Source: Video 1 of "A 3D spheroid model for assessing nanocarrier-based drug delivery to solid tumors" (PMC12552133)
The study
The authors set up 3D co-cultures of human cancer cells and stromal cells as a model of pancreatic ductal adenocarcinoma, and use them to test drugs and drug-carrying nanoparticles.

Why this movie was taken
It is part of the basic description of how the co-cultures behave over time under different culture conditions. PANC-1 pancreatic cancer cells (KRAS G12D mutant) were mixed with hPSCs (SV40-immortalized human pancreatic stellate cells, a source of cancer-associated fibroblasts) in an ultra-low-attachment round-bottom 96-well plate, centrifuged to bring the cells together, and filmed in an Incucyte live-cell imager. This well has no added Matrigel and no drug. The condition is not printed in the frames; it is taken from the file order and caption. The cell ratio is not stated for this movie (the matching figure uses 5:1 PANC-1:hPSC). Single panel, greyscale transmitted light, no fluorescent markers. The printed clock runs from 0 d to 10 d, with 82 frames (about 3 h apart if evenly spaced). Scale bar 1 mm; field 4.34 x 3.25 mm.

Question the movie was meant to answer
How do the size, shape, compactness and edge of the PANC-1:hPSC cell mass change, if at all, over 10 days without added matrix?

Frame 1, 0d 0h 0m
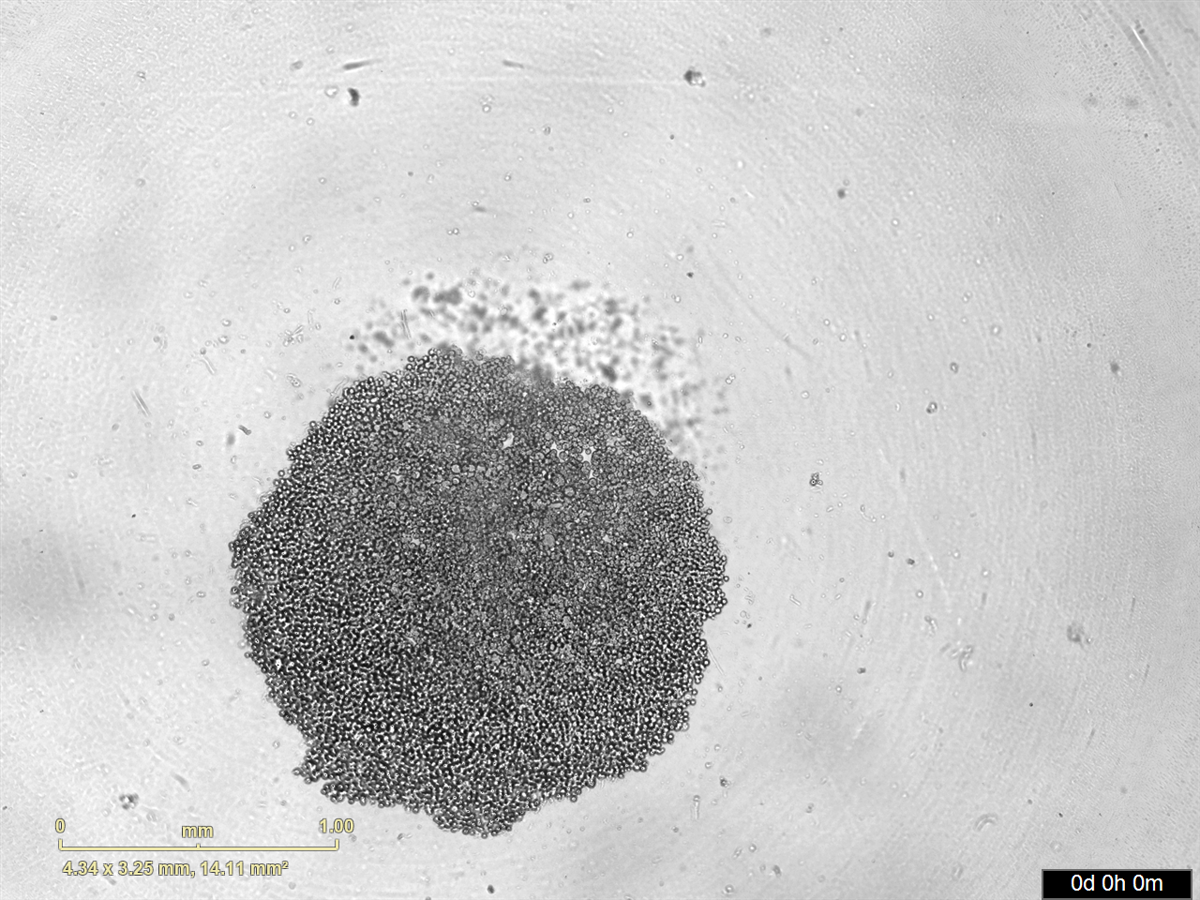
PANC-1 carcinoma cells and pancreatic stellate cells have just been spun together on a surface they cannot grip, so their main available partners are one another. In other spheroid systems, formation runs through aggregation, compaction and then growth, with E-cadherin and actin carrying the first two steps and integrin signalling through FAK contributing in a cell-type-specific way (PMC6361217). PANC-1 cells alone gave only loose aggregates in agarose-coated wells, which was put down to weak cell-cell adhesion (PMC3769301), while stellate cells are contractile and secrete collagen and fibronectin. With no Matrigel added, the movie asks how far the cells' own adhesion, contraction and matrix can compact the mass, and whether it then grows, sheds cells or loosens over 10 days.

At this point the cells are gathered but not yet a tissue. They lie in a broad, roughly round disc about 1.8 mm across, probably only one to a few cells thick, since single rounded cells can be resolved almost throughout. Small cell-free gaps remain, and individual cells stud the ragged edge, so no shared tension has smoothed the boundary. The blurred specks beside the disc lie at another depth and are more likely dirt or marks on the plastic than part of the cell population. Without markers, the two cell types cannot be told apart.

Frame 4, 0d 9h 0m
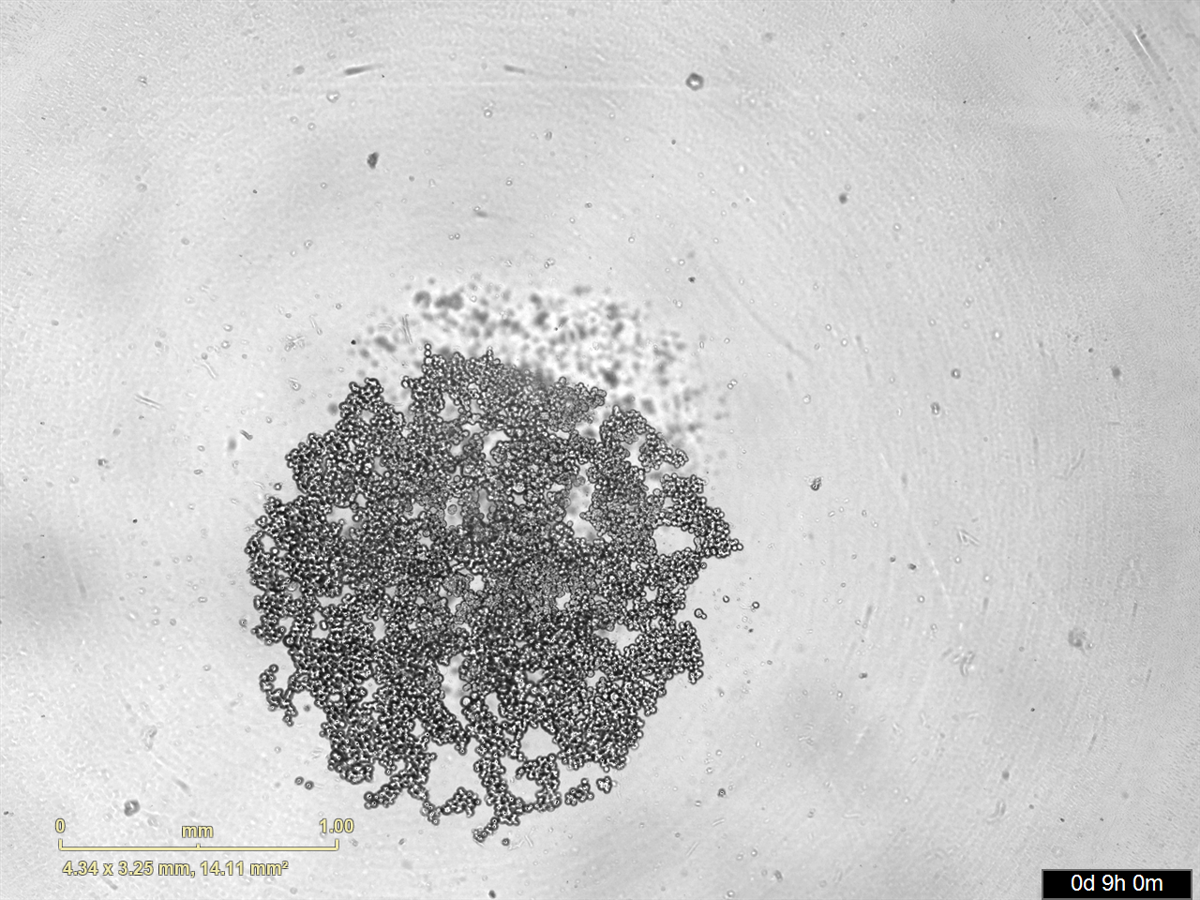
The cells are now sticking to their nearest neighbours and drawing into local clusters, but the mass is not yet contracting much as a whole. By 3 h small gaps have opened in the nearly continuous disc. By 9 h the larger ones are several cells wide, leaving a network of clumps joined by strands. The overall footprint shrinks only slightly, while the edge becomes deeply notched and a few small clusters separate from it.

This is how a thin cohesive layer behaves on a surface it cannot grip: local adhesion, probably helped by cortical actomyosin tension, gathers cells from the spaces between clumps, and the weakest links part. Extensive cell death is a less likely cause, since little debris accumulates. Most cells remain rounded and individually distinct, so tight, flattened junctions are not evident.

The blurred specks beside the disc keep their place on the plate while the cells rearrange, so they are probably marks or dirt on the plastic rather than cells waiting to join.

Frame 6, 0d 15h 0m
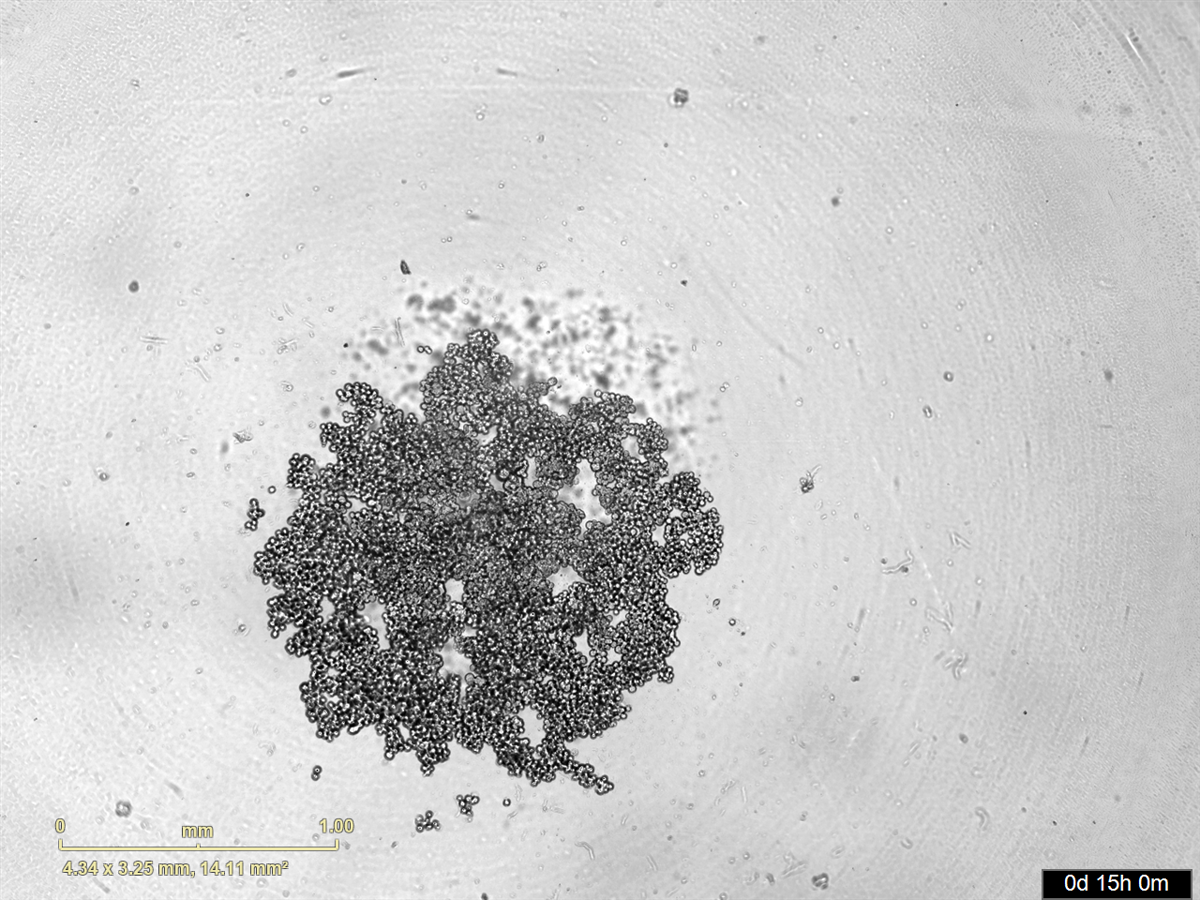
The clumps are now pulling on each other as well as gathering locally, so the network is starting to draw in as a whole. Many of the small gaps have closed, and the chains and loops of cells at the lower margin have been reeled into thicker lobes. The footprint has narrowed modestly, from about 1.8 to 1.7 mm. Cell-cell adhesion and cortical tension probably drive this, perhaps with help from the contractile stellate cells, which cannot be identified here. Rearrangement explains it better than growth, because cells are filling gaps while the outline shrinks.

The pull is uneven. Several large holes persist or have reshaped, the edge remains lobed, and a few small clusters that lost their links are stranded outside, with no visible strand left to pull them back. The cells are still round and individually visible, so the mass is denser but not yet a compact spheroid.

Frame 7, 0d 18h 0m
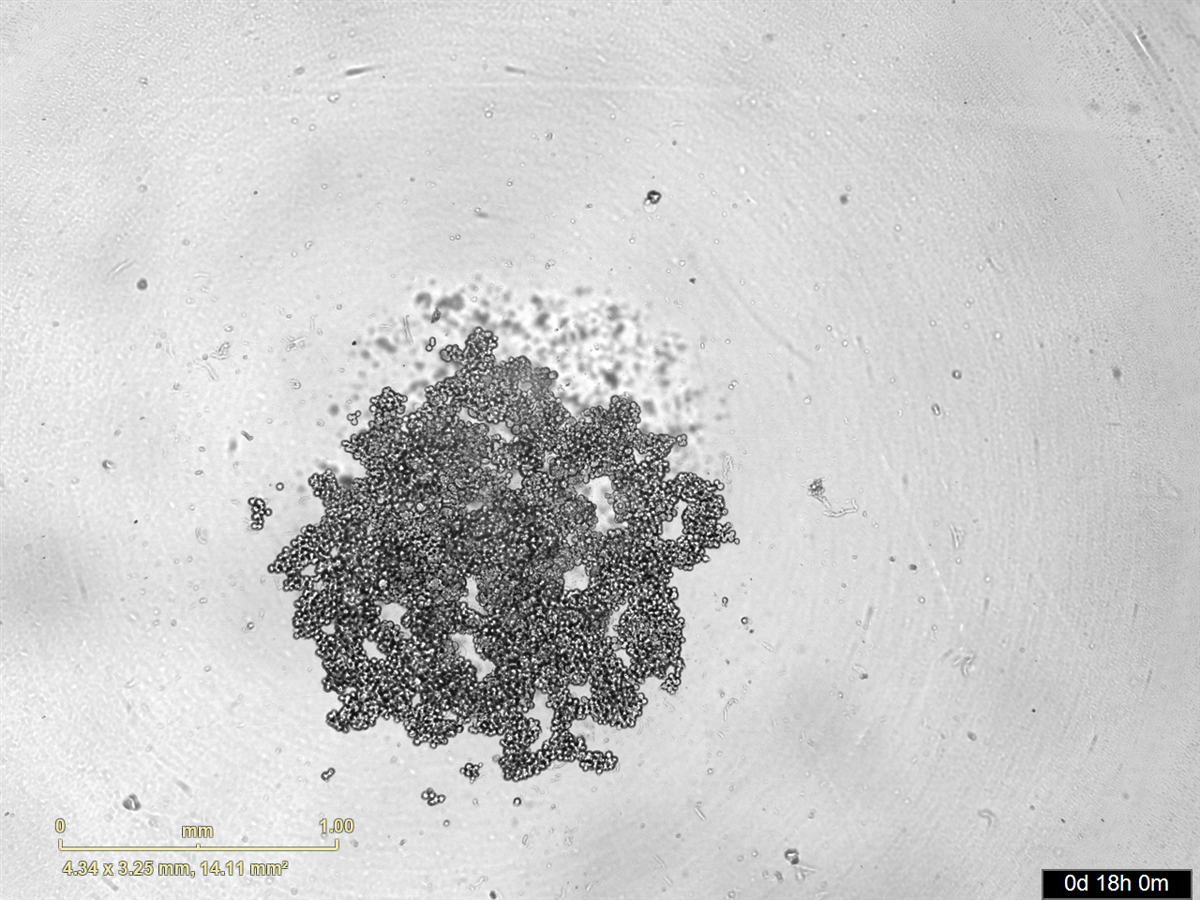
The cell network keeps drawing inward while its weak links tear. The outline encloses about 7% less area than 3 h earlier: the left and lower margins and much of the right margin retract by roughly 0.05 to 0.1 mm, while a lobe on the right stays out and keeps the overall width near 1.7 mm. The resisting parts are being stretched: the lower tail now hangs from narrow strands, the hole in the right-hand lobe has widened, and new slits have opened in the upper part. This is what adhesion and probably actomyosin tension would do in a patchy layer, with well-linked clumps pulling in and thin bridges yielding. Most cells remain round and distinct, so the mass is gathering without yet becoming a tight tissue.

Two stranded clusters below the mass moved about 0.1 mm toward it without a visible link. They may be sliding on the curved well, carried by fluid or tethered by unseen material; two other stray groups stayed put.

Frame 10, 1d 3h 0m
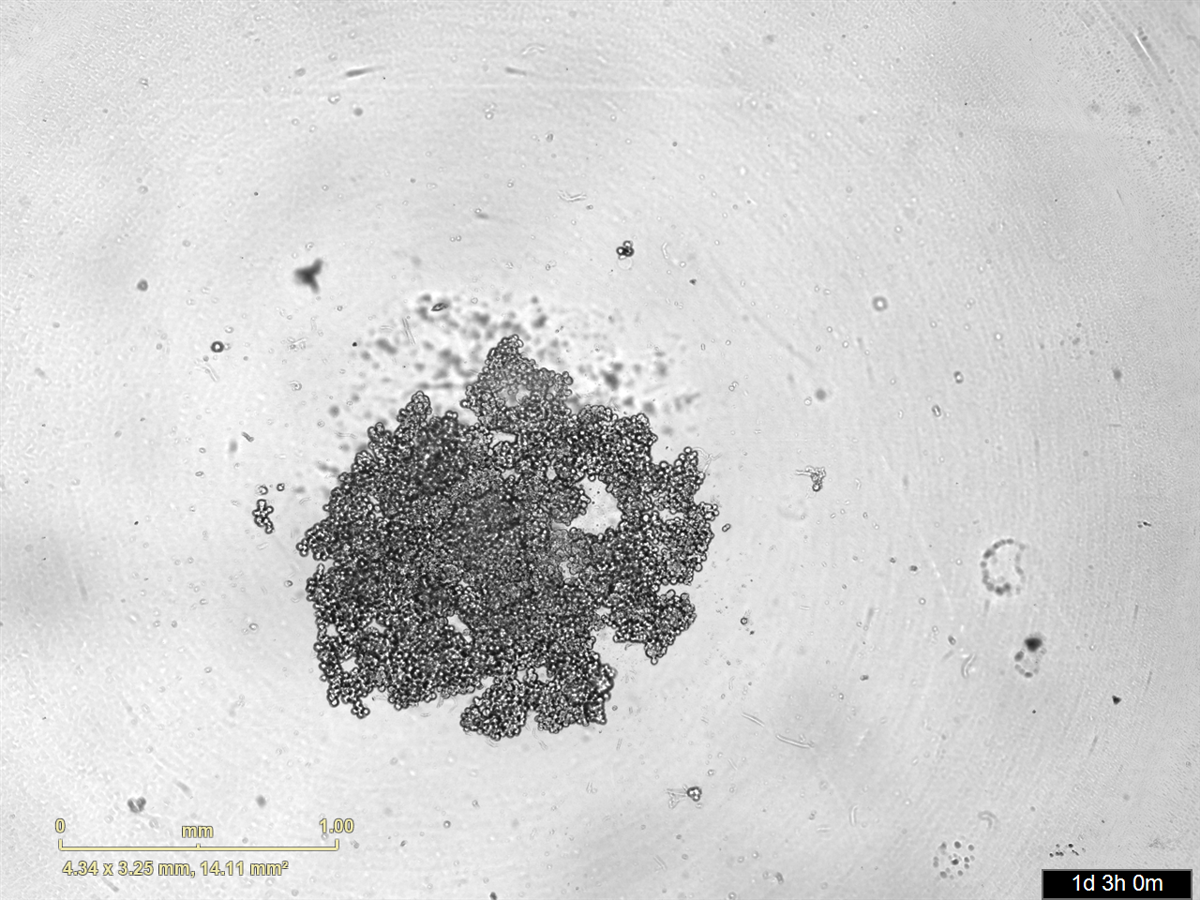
Consolidation now outpaces tearing, and the cell network is becoming a more continuous sheet. Its width falls from about 1.7 to 1.5 mm and its height from about 1.6 to 1.45 mm. Most holes in the left and lower parts shrink or close, and the thin lower tail is reeled into a thick lobe. Closing gaps while the outline shrinks again point to adhesion and probably actomyosin tension moving existing cells together, although some division cannot be excluded.

Weak links still yield: the rim around the lower-right gaps breaks open by 24 h, leaving a deep notch, and the largest hole on the right persists, somewhat wider and rounder. Cells at the centre look finer and less distinct, perhaps from closer contacts or stacking, but those at the edge remain round and the border lobed.

The stray clusters below are no longer separate and have probably been incorporated. A free clump above also moved about 0.2 mm toward the mass without visible contact, favouring sliding or fluid drift over pulling.

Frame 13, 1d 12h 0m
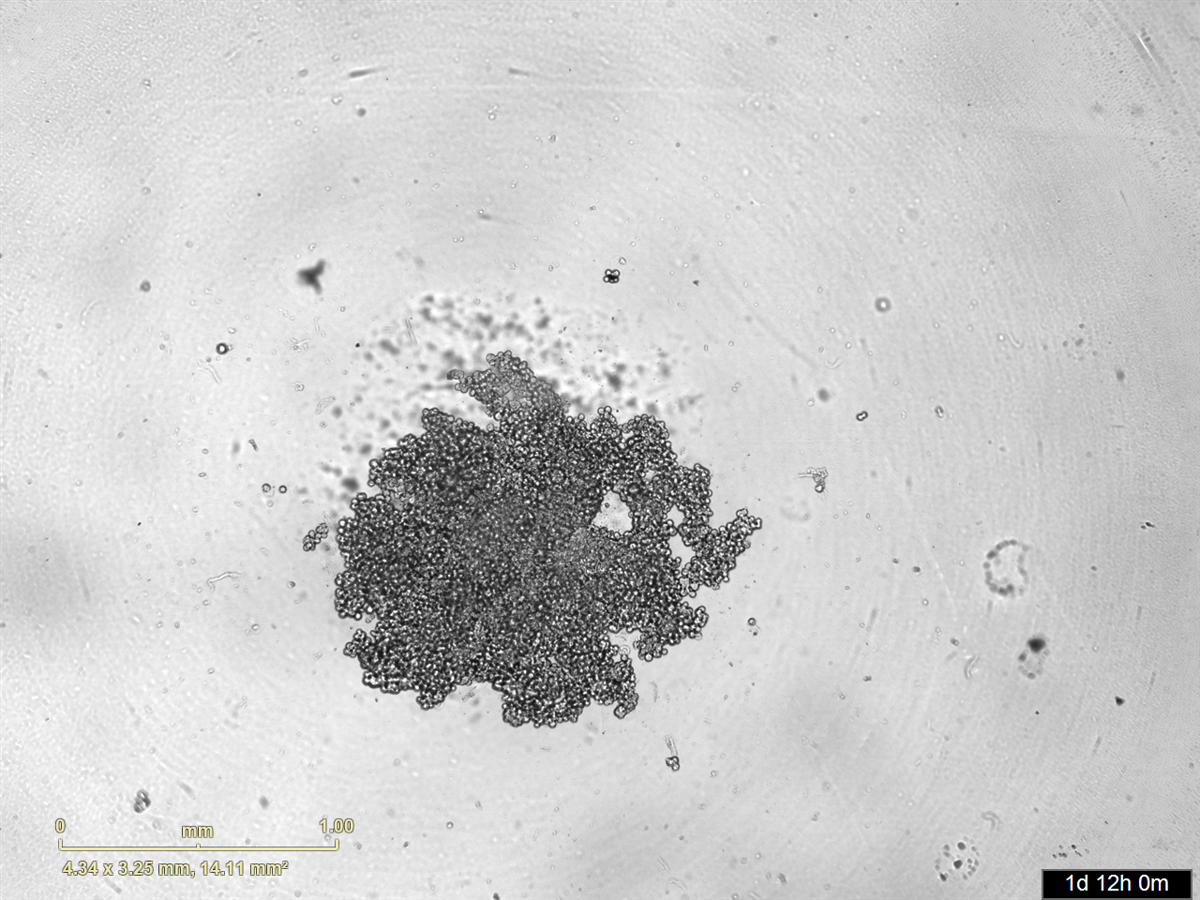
The cell sheet keeps consolidating while its right margin tears. Its height falls from about 1.45 to 1.35 mm, the lower-left gaps close, and the largest hole shrinks without sealing. The upper tail first thins, then gathers into a thicker flap. The central cells look more tightly packed, consistent with strengthening adhesion and probably actomyosin tension, although stacking could look similar and growth cannot be ruled out.

Slits open in the right rim by 1d 9h, and by 1d 12h a chain of cells has swung outward while still attached. It keeps the overall width near 1.5 mm, hiding the narrowing of the main body. Tension is probably parting weak links there; invasion is unlikely because the cells move as an intact strand of rounded cells. Some of the left-edge retreat is the whole mass shifting right, not contraction.

Free clumps above, below and to the left each move 0.1–0.2 mm inward. Convergence from three sides favours sliding down the curved well over a one-way fluid current.

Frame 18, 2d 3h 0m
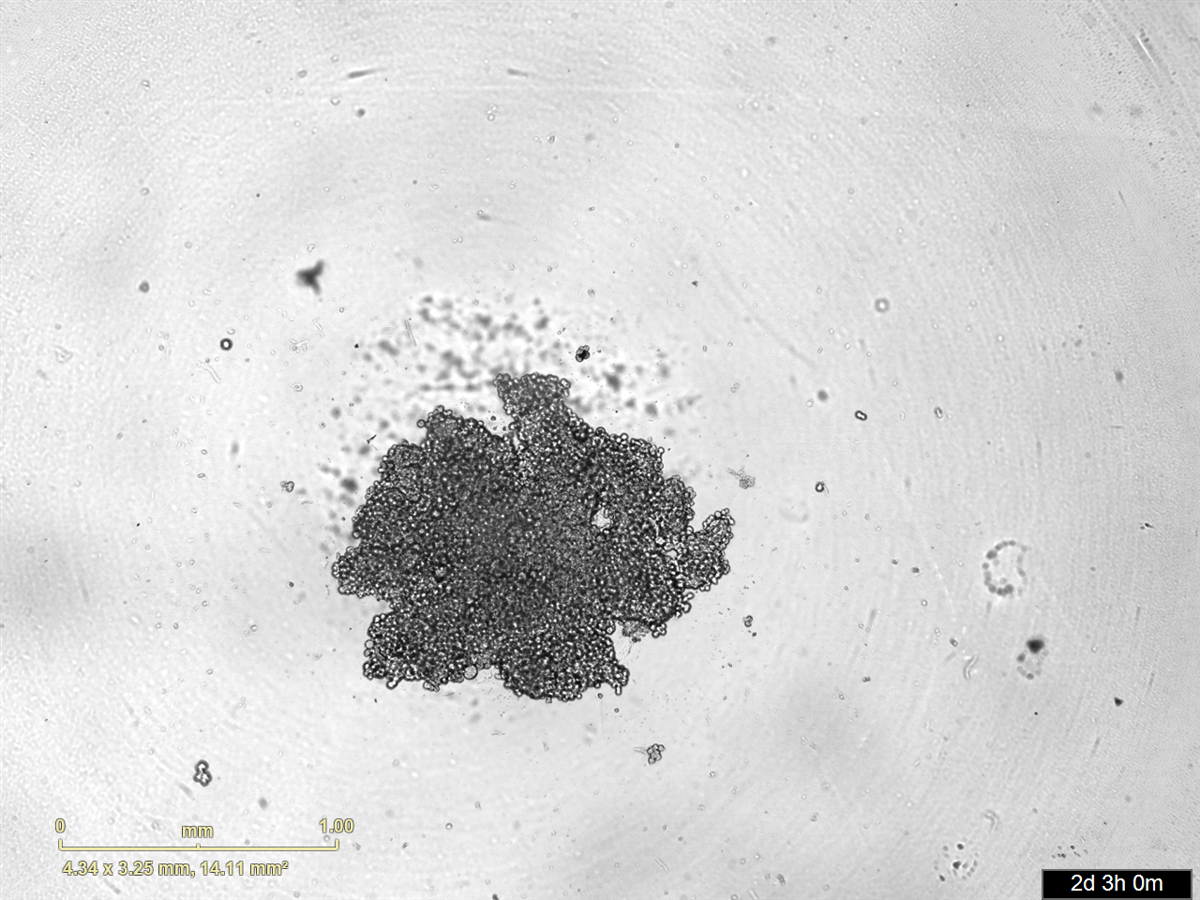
The cell sheet is now healing its tears as it contracts: the right-hand strand that swung outward is drawn back and fuses along most of its length by 1d 21h, leaving a blunt lobe. Its links evidently held, so the damage was reversible. The largest hole shrinks to a few cells across, and the footprint falls from about 1.5 × 1.35 to 1.45 × 1.2 mm. Adhesion and cortical tension are probably still moving existing cells together; any division is masked by this compaction.

Contraction remains patchy. A slit opens beside the base of the upper flap by 2d 3h, and clefts still separate the lobes, whose edge cells stay round. A smooth spheroid has not formed, so tension around the rim is probably weak or discontinuous.

The left-hand free cluster has apparently been incorporated. The upper clump jumps nearly 0.3 mm between 1d 15h and 1d 18h, then stalls just short of the mass, which fits sliding or drift better than steady cellular pulling.

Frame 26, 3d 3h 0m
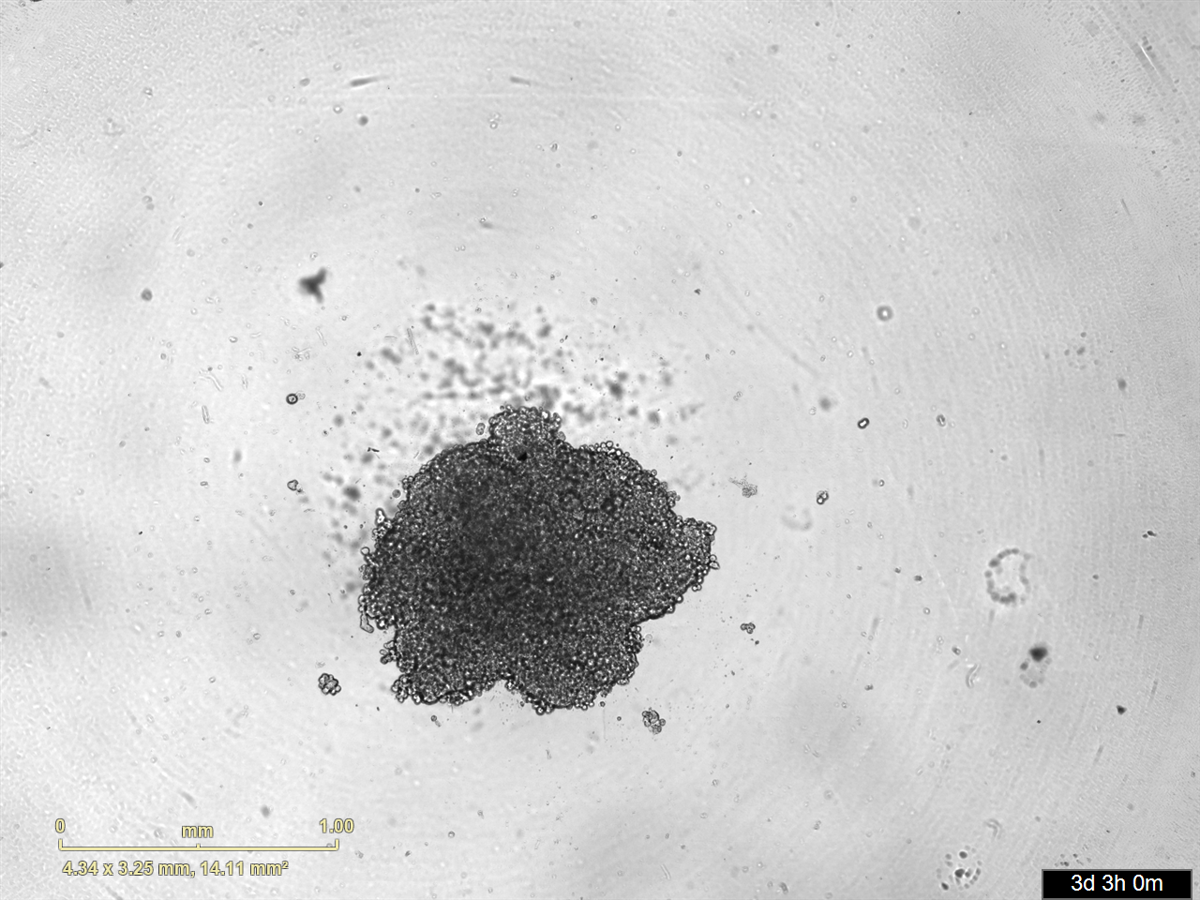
The cell sheet has sealed its remaining obvious holes and is now probably piling into a thicker, multilayered tissue. The last large hole and the slit beside the upper flap both close by 2d 12h. The footprint then keeps shrinking, from about 1.45 × 1.2 to 1.3 × 1.1 mm overall, while the centre transmits less light and its cells become harder to resolve. With little visible shedding, stacking and closer packing explain this best; division may add cells, and central death cannot be excluded without a viability marker.

Tension now seems better shared around the rim, because the upper margin rounds into a nearly continuous arc and the right lobe and upper flap shorten into blunt knobs. The lower clefts persist, and edge cells stay round, so compaction is incomplete.

The upper free clump has joined by 2d 12h, probably as the dark spot at the flap's base. The lower-left clump travels over 0.5 mm inward, still unattached, which again fits passive sliding.

